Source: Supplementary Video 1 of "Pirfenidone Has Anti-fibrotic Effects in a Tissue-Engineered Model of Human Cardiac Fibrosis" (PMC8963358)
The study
The authors embed human induced pluripotent stem cell-derived cardiomyocytes (iPS-CM), alone or mixed with human fetal cardiac fibroblasts, in a light-crosslinked gelatin methacryloyl (GelMA) hydrogel, to build a 3D model of human cardiac fibrosis for drug testing.

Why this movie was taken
It belongs to the optimisation step, in which cell density and the ratio of the two cell types were varied and beating was monitored. This construct has 28 million cells/mL, 100% iPS-CM and no fibroblasts, in 7.5% GelMA, imaged at day 7 after fabrication. No TGF-β1 or drug treatment is stated for it. Single grey-scale panel, apparently transmitted light, with no fluorescent marker described. Frame interval, playback speed and scale are not stated, and no clock or scale bar is visible in the frames supplied.

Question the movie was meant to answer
Is there contractile movement in this construct, and if so, how is it distributed across the field and over time?

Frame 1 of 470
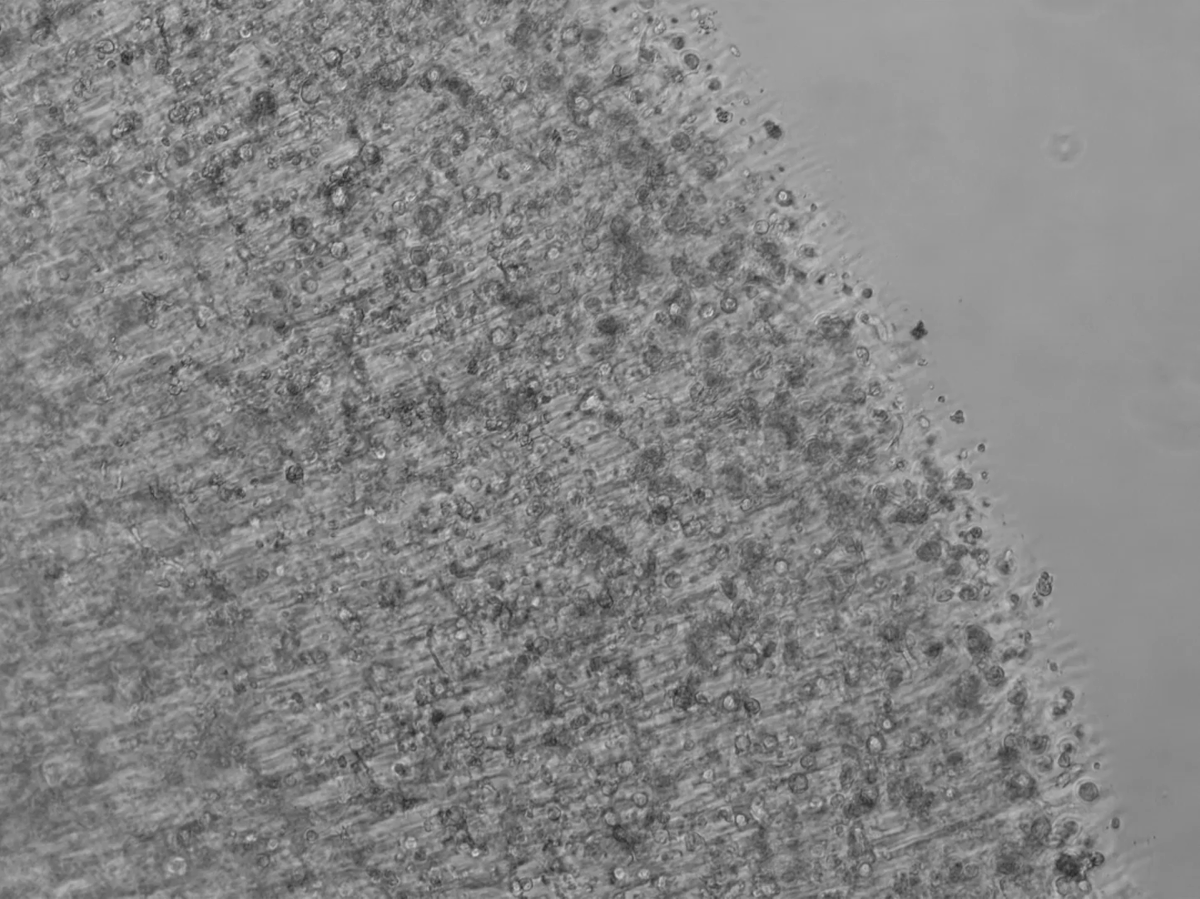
This construct is human iPS-derived cardiomyocytes held in light-crosslinked GelMA, which offers them integrin-binding and protease-cleavable gelatin sequences but also resists their pull elastically. In other preparations, such immature cardiomyocytes fire spontaneously: each action potential admits calcium, the sarcoplasmic reticulum releases more, and actomyosin shortens the cell before calcium removal lets it relax. Beats become shared when gap junctions join neighbours, although a contracting cell can also tug passive ones through the gel. At 28 million cells/mL the average spacing is roughly 30 µm, so coupling depends on cells clustering or spreading until they touch. The movie asks whether cardiomyocytes without added fibroblasts move this matrix by day 7, and whether they do so together or in separate patches.

At this moment the gel is densely populated up to its free border with the medium. Many cells still look rounded and single, while others form dark, compact clumps that are the likeliest sites of contact; some small dark bodies may be dead cells or debris. The fine parallel streaks run on into the sparsely populated rim, so they are probably gel texture rather than aligned myofibrils. One still frame cannot reveal contraction, viability or electrical coupling; it gives the reference position for later displacement.

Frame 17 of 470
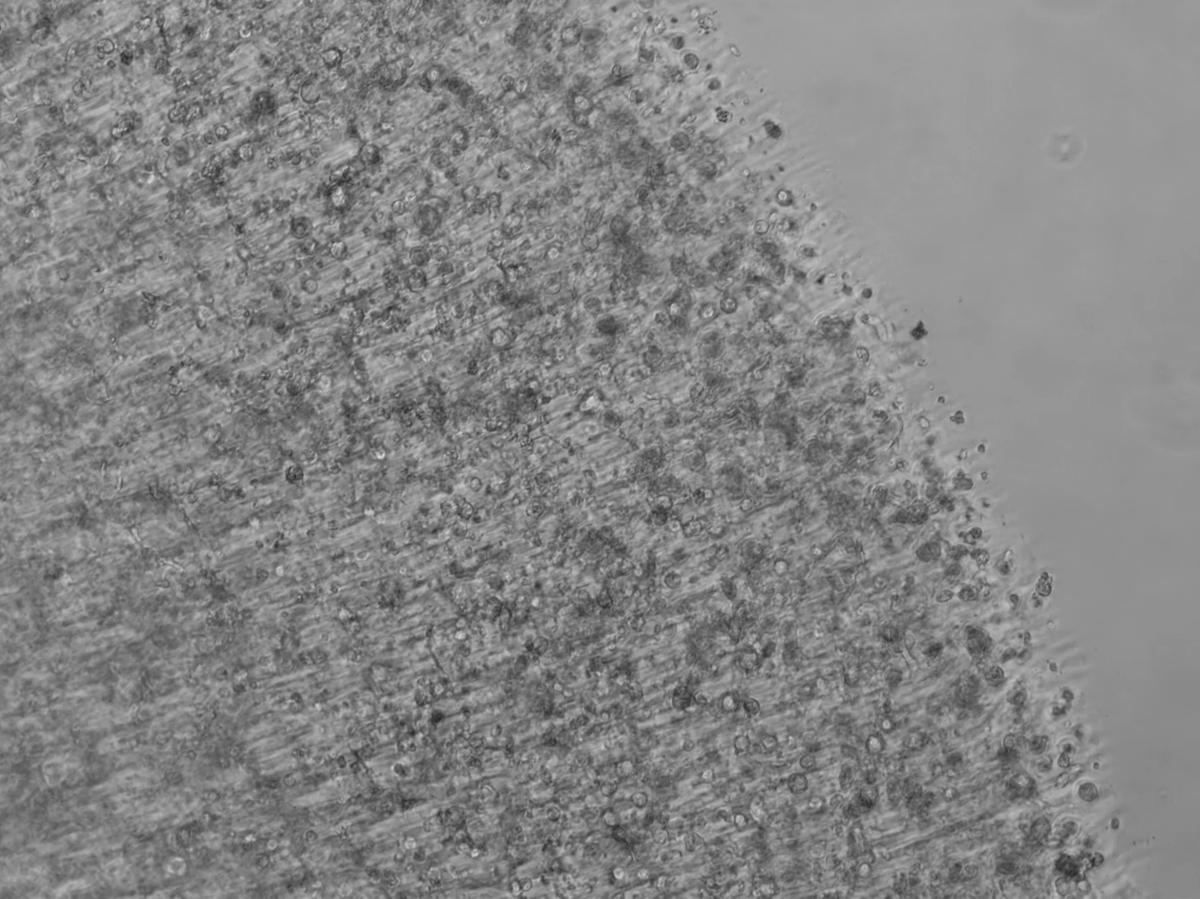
Individual cardiomyocytes are already beating in this gel, each small patch at its own time. A dark clump in the mid-interior is shortened at the start and relaxes by about frame 15, so the rounded cells beside it drift back outward. A patch deep in the gel relaxes within the first few frames, while another begins to shorten as these let go. Each movement is a fraction of a cell diameter and stays within one or two cells, so it is easily lost in the faint shake of the whole field.

The cells therefore do not share one resting state, and this opening stretch is not a quiet baseline. No pull runs along the free border or draws the construct inward. Actomyosin is probably shortening these cells after spontaneous calcium release, as in other iPS-derived cardiomyocytes, but transmitted light reports only the movement.

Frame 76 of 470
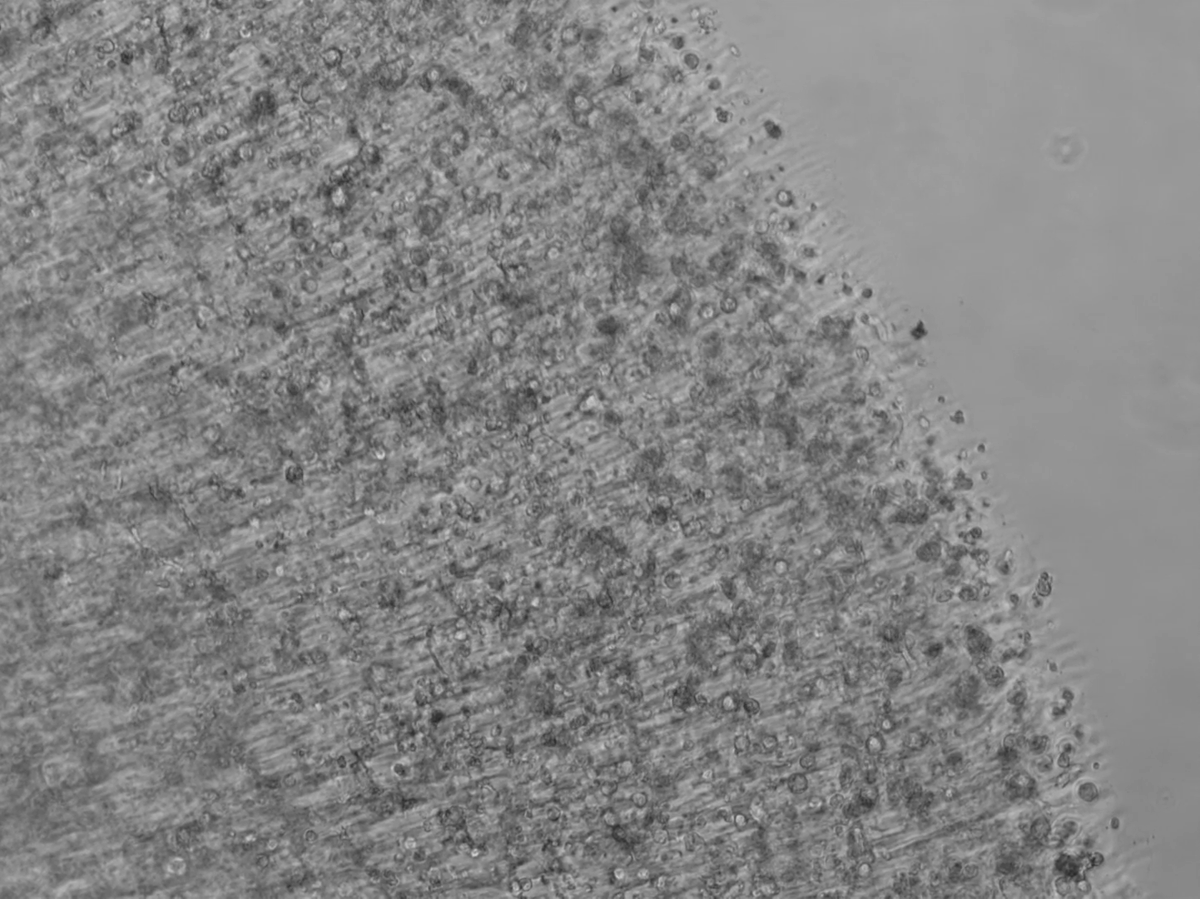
Small groups of cardiomyocytes shorten and recoil all through the gel, without a common beat. A compact clump near the free border pulls in at about frames 22 to 40 and again from about 67. A patch deep in the interior twitches near 40 and 72, and a touching pair of rounded cells far from the border shortens near 60. Two active spots less than three cell diameters apart take turns: one contracts near frames 30 to 52, the other near 50 to 60.

That separation is the useful clue. If gap junctions joined these neighbours well, one action potential should reach both almost together. Each group probably follows its own pacemaker instead. The cells return to their starting places after each twitch, as expected if the gel is stretched elastically, so no lasting compaction builds up. The slight softening of outlines elsewhere is not a beat.

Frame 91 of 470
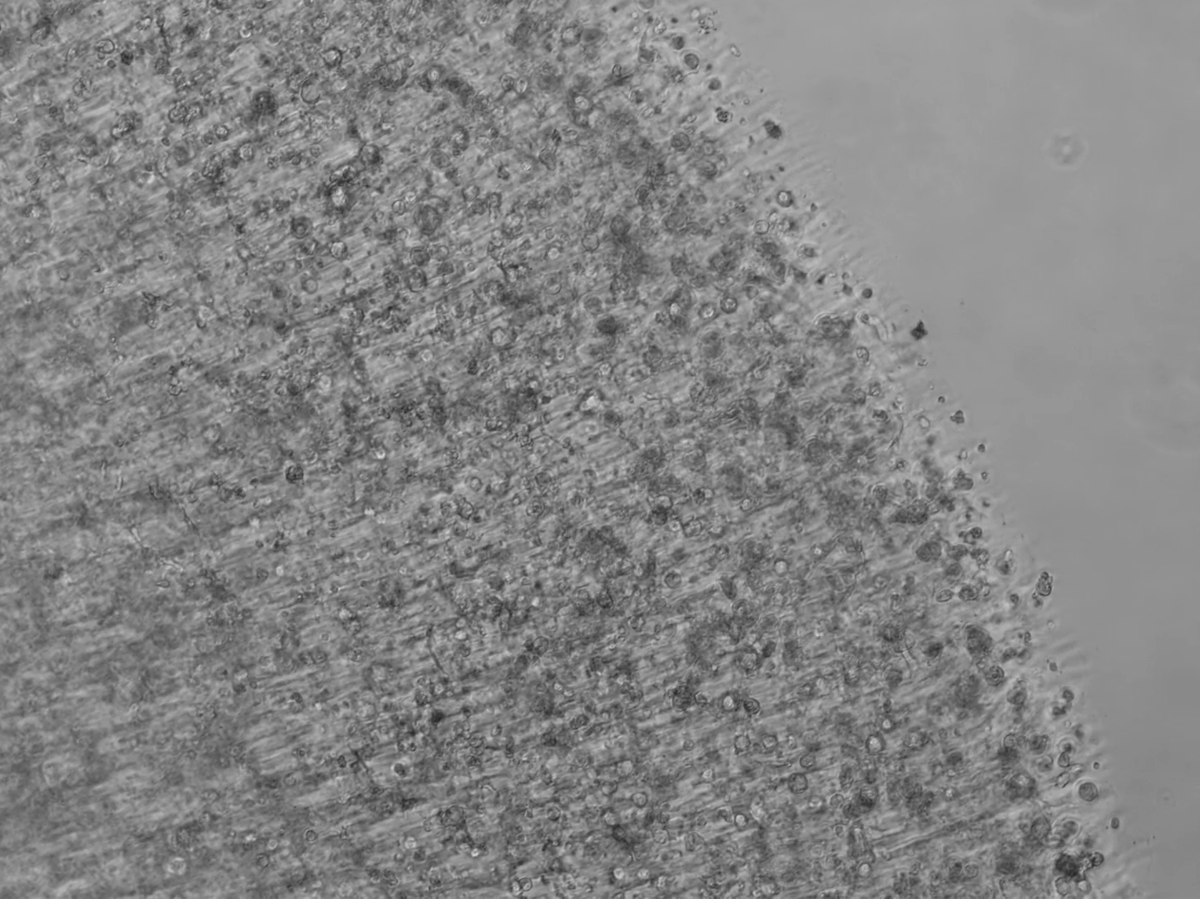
Several cardiomyocyte groups finish a contraction while others begin one. The touching rounded pair deep in the gel relaxes at about frame 81, and its outlines return to where they were before the twitch. The clump near the free border lets go at about 87, just as another spot close to the border starts to shorten. Meanwhile the dark clump in the mid-interior stays at rest throughout, so a neighbourhood can be silent while others work.

The return of the rounded pair shows that cells need not be spread or elongated to beat at day 7. They must have enough sarcomere organisation and grip to deform themselves and the gel touching them. Their pull fades within about a cell diameter or two, probably because the crosslinked GelMA resists it and no neighbour adds force at the same moment.

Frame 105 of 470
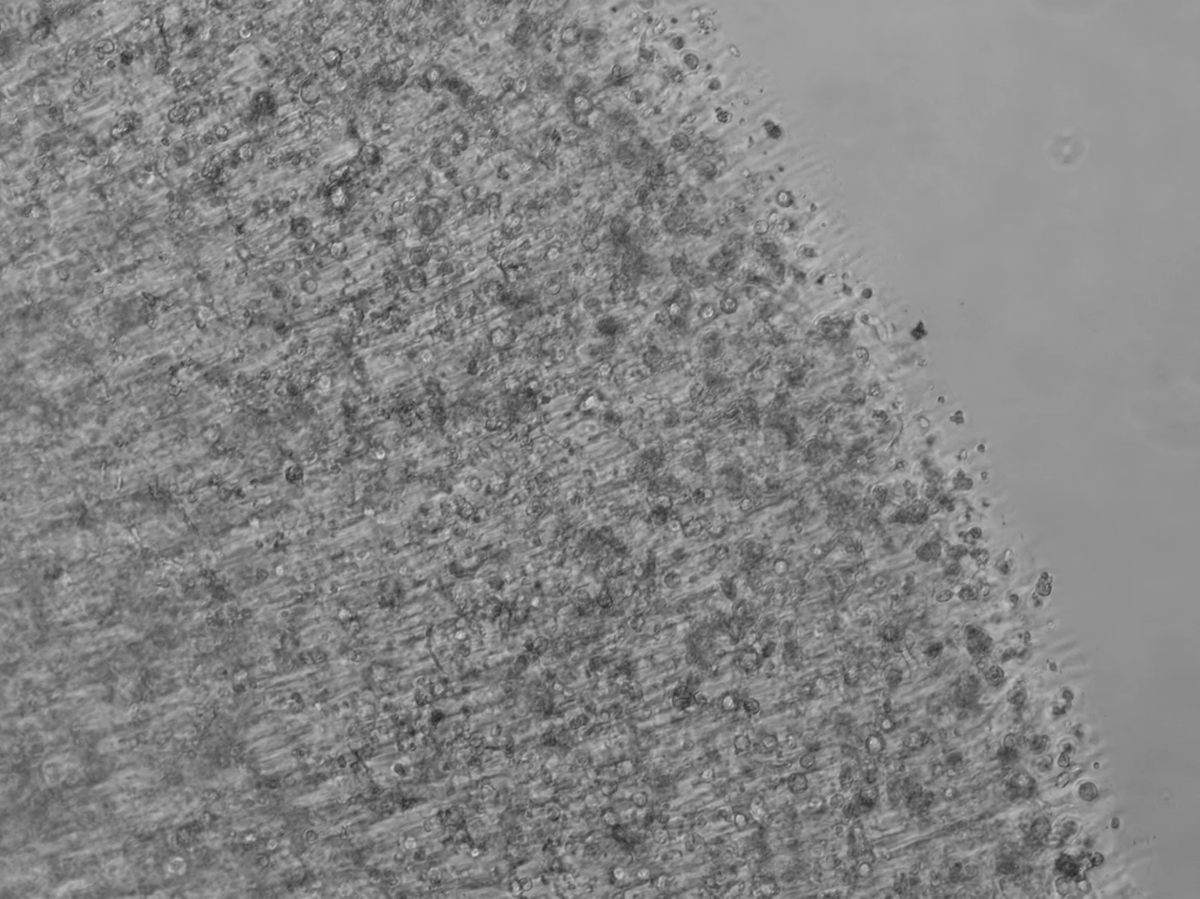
The cardiomyocytes keep beating out of step. One spot near the border relaxes at about frame 98, a site in the near-border interior gives a brief twitch at about 96 to 105, and two other interior sites begin to shorten near 101. The mid-interior clump remains relaxed, between its own beats. No wave of displacement links one event to the next.

The contractions also differ in length. Some sites are shortened for about ten frames, others for twenty or more. In cardiomyocytes the length of a twitch depends on how long calcium stays raised and how fast it is pumped back, and it also varies with cell maturity. Such differences therefore probably reflect unlike cells acting alone, although a stiffer or looser hold by the gel could slow or speed the visible movement too.

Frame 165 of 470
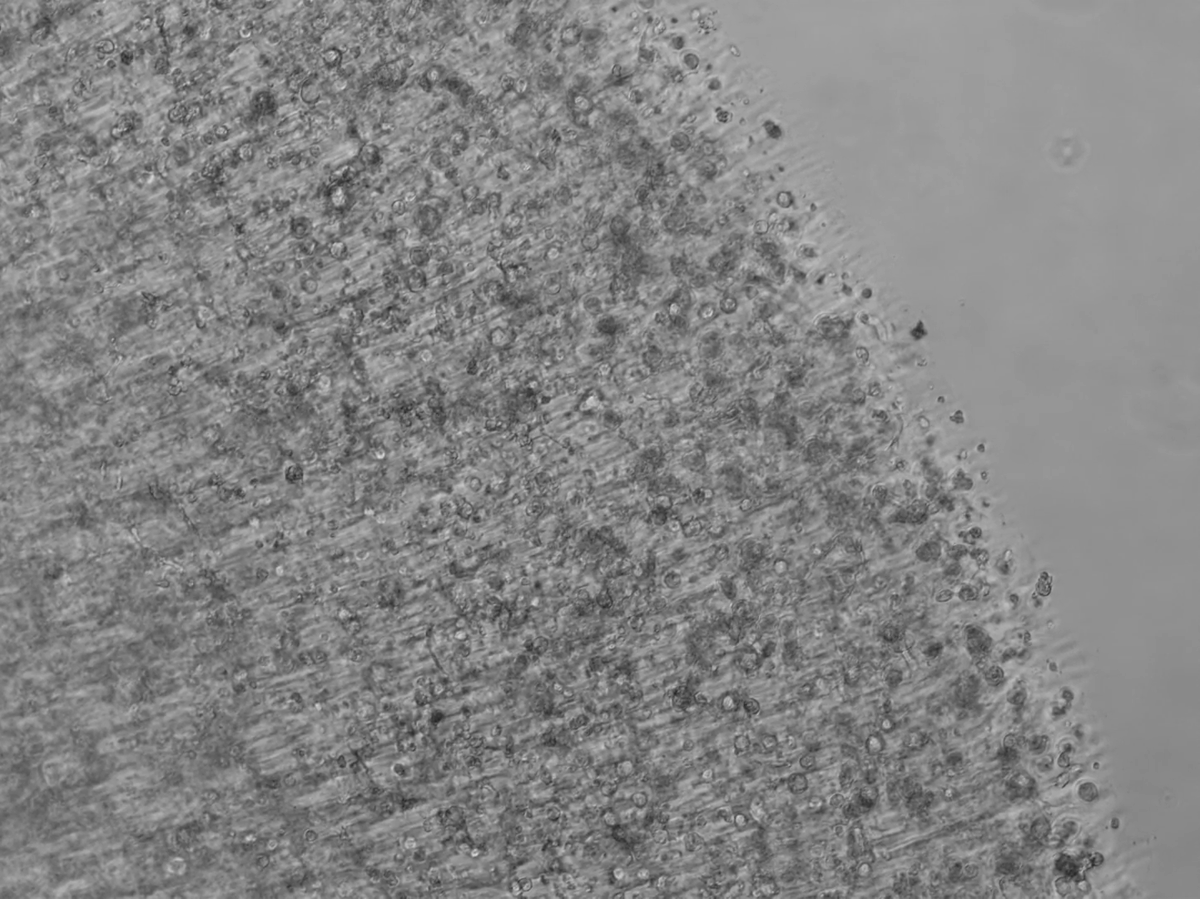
A group of cardiomyocytes in the mid-interior gives one of the clearest contractions. From about frame 126 to 152 a dark clump and the cells facing it move toward each other, by a little under a tenth of a rounded cell's diameter, and then recoil to their starting places. Movement inward from both sides is what shortening produces; a focus change or drift would not do this.

Most other active sites also beat at least once in this interval, at different moments. A deep patch twitches twice, near 110 and 146, and a clump near the border contracts near 130. A rounded cell in a nearby cluster shortens at about 137 and holds. The cells along the border are not uniformly still either. Contractile machinery is therefore working at many depths, and what is missing is a signal that makes the sites fire together. Beating at scattered sites also argues against general cell death.

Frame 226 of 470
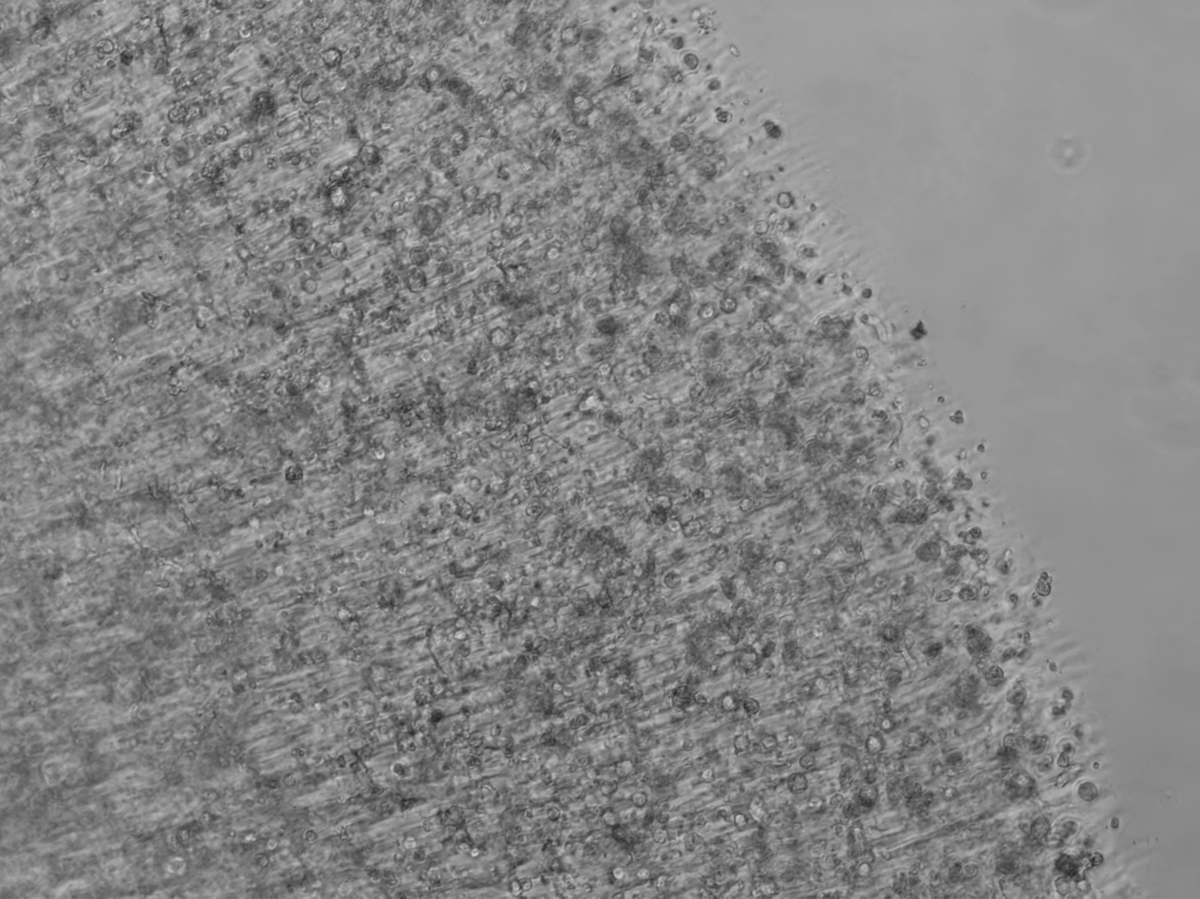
Neighbouring cardiomyocytes run on very different rhythms. In one cluster a rounded cell remains shortened from the previous interval until about frame 207. A site only three cell diameters away shortens and relaxes near 171 to 179 and begins again near 215. The deep rounded pair contracts again at about 172 to 190, and spots close to the border twitch on their own schedules.

Tension in one place therefore does not capture the rhythm of the next, either electrically or through the gel. The absence of fibroblasts may contribute. In engineered heart tissues, iPSC-derived cardiac fibroblasts drove compaction within 72 hours that was not seen with cardiomyocytes alone (PMC10828555), which would bring cells closer. In mouse cultures, fibroblasts can also connect separated cardiomyocytes electrically (PMC3123623). This movie has no mixed construct, so that link remains a guess.

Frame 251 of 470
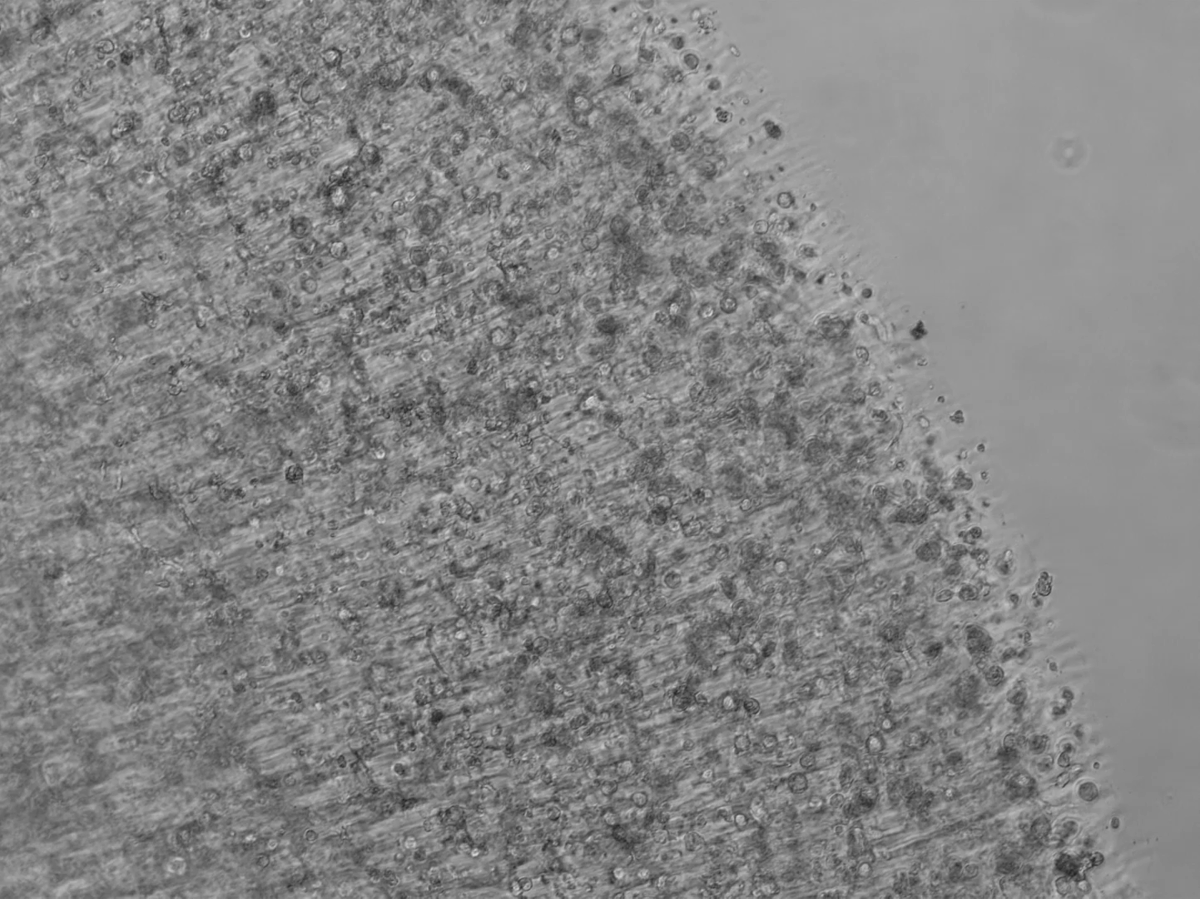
Cardiomyocyte groups near the free border and deep in the gel are both active. Toward the border, one interior spot shortens at about frames 235 to 252 while a clump finishes relaxing at about 242. Farther in, other sites contract and let go at different moments. The two close neighbours that took turns earlier now overlap, starting near 239 and 242.

That overlap is probably chance: two independent oscillators with unlike periods must sometimes coincide, so one shared beat does not show coupling. Activity at both depths suggests that cells in the interior receive enough oxygen and fuel to cycle calcium and actomyosin at this age. It does not show that all cells do, because many bodies show no movement that can be resolved and some of them may be non-myocytes, dead or simply out of focus.

